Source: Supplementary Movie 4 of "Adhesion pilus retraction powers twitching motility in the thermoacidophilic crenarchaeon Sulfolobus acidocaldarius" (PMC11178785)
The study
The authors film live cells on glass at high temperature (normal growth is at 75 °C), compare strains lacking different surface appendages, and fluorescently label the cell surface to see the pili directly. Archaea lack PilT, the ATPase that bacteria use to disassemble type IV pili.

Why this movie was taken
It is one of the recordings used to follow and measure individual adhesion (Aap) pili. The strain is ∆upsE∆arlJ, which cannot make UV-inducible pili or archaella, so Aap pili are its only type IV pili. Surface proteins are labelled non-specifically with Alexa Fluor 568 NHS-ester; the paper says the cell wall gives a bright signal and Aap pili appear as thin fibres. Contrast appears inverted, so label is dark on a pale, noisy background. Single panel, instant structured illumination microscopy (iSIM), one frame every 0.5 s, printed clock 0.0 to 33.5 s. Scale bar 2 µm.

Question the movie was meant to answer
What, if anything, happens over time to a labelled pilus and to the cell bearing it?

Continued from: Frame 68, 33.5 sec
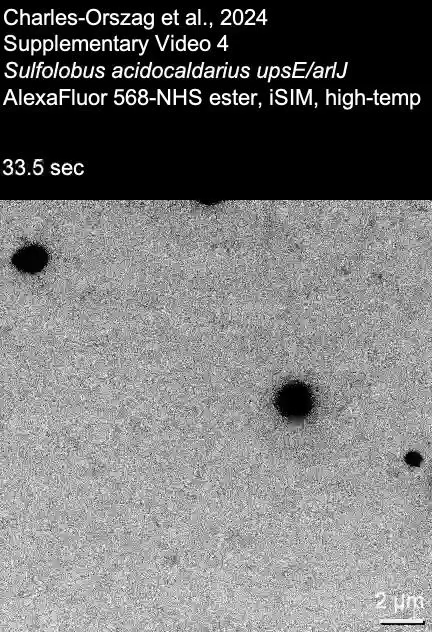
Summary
Aap pili are helical pilin polymers that AapE and AapF are thought to assemble from the membrane and that help *Sulfolobus* hold onto surfaces. Here one cell appears to reel itself along a single Aap pilus. From the first frame, a faint, nearly straight fibre about 11 µm long lies on or near the glass, its line meeting the larger cell's flank. The cell moves up it for about 10 µm in 33.5 s, averaging 0.3 µm/s along the fibre, with one clear backstep, near 11.5 s. The fibre's darker stretch stays in place until the cell reaches it, the far end stays put within about a micrometre, and no fibre is left behind the cell. By the end only about 1.5 to 2 µm remains ahead. The upper left cell and right-hand body stay anchored throughout. An unanchored cell crosses the field the opposite way between 4.5 and 7.0 s at up to about 14 µm/s, probably carried by convection.

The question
This movie answers it well for the cell and, with care, for the pilus. The span between the cell's leading edge and the fibre's fixed far end shrinks from about 11 µm at the start to about 6 to 7 µm at 15.5 s, 5 µm at 20.5 s and under 2 µm at 33.5 s, and the lost length is on the cell's side. That is the pattern of a pilus gripping the glass and retracting at its base, without PilT. The fibre is near the noise in single frames, so it is judged best by comparing many; its junction with the cell is always hidden in glow, so disassembly into the membrane is inferred. The label is non-specific and does not itself prove that the fibre is an Aap pilus.

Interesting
First, the cell's motion is very unequal in direction. Half-second steps vary by about 0.09 µm along the fibre but 0.28 µm across it, whereas a free cell would jiggle about a micrometre both ways. The large sideways swings, as at 8.0 and 21.0 s, therefore fit a body pivoting on a long tether and do not count against a pull. Confidence is fairly high. Tracking cells lacking Aap pili beside passive beads would test it.

Second, the pace is uneven: about 0.4 µm/s in the first 5 s, near 0.2 µm/s around 10 to 15 s, where the backstep falls, then about 0.3 µm/s, and slower again at the end. Drag from other contacts, changing load or pauses of the machinery could each do this. The outer fibre also shifts sideways by about half a micrometre in the first half, so it is not gripped all along. Confidence is moderate. A brighter pilin-specific label, and force measurements on a held cell, would separate these.

Third, the right-hand anchored body appears only about 0.7 µm across, less than half the larger cell's apparent width. It could be a small cell or a large shed vesicle, though glow distorts size. Confidence is low to moderate. A DNA stain with a membrane dye, followed by electron microscopy, would distinguish them and show whether it bears pili.

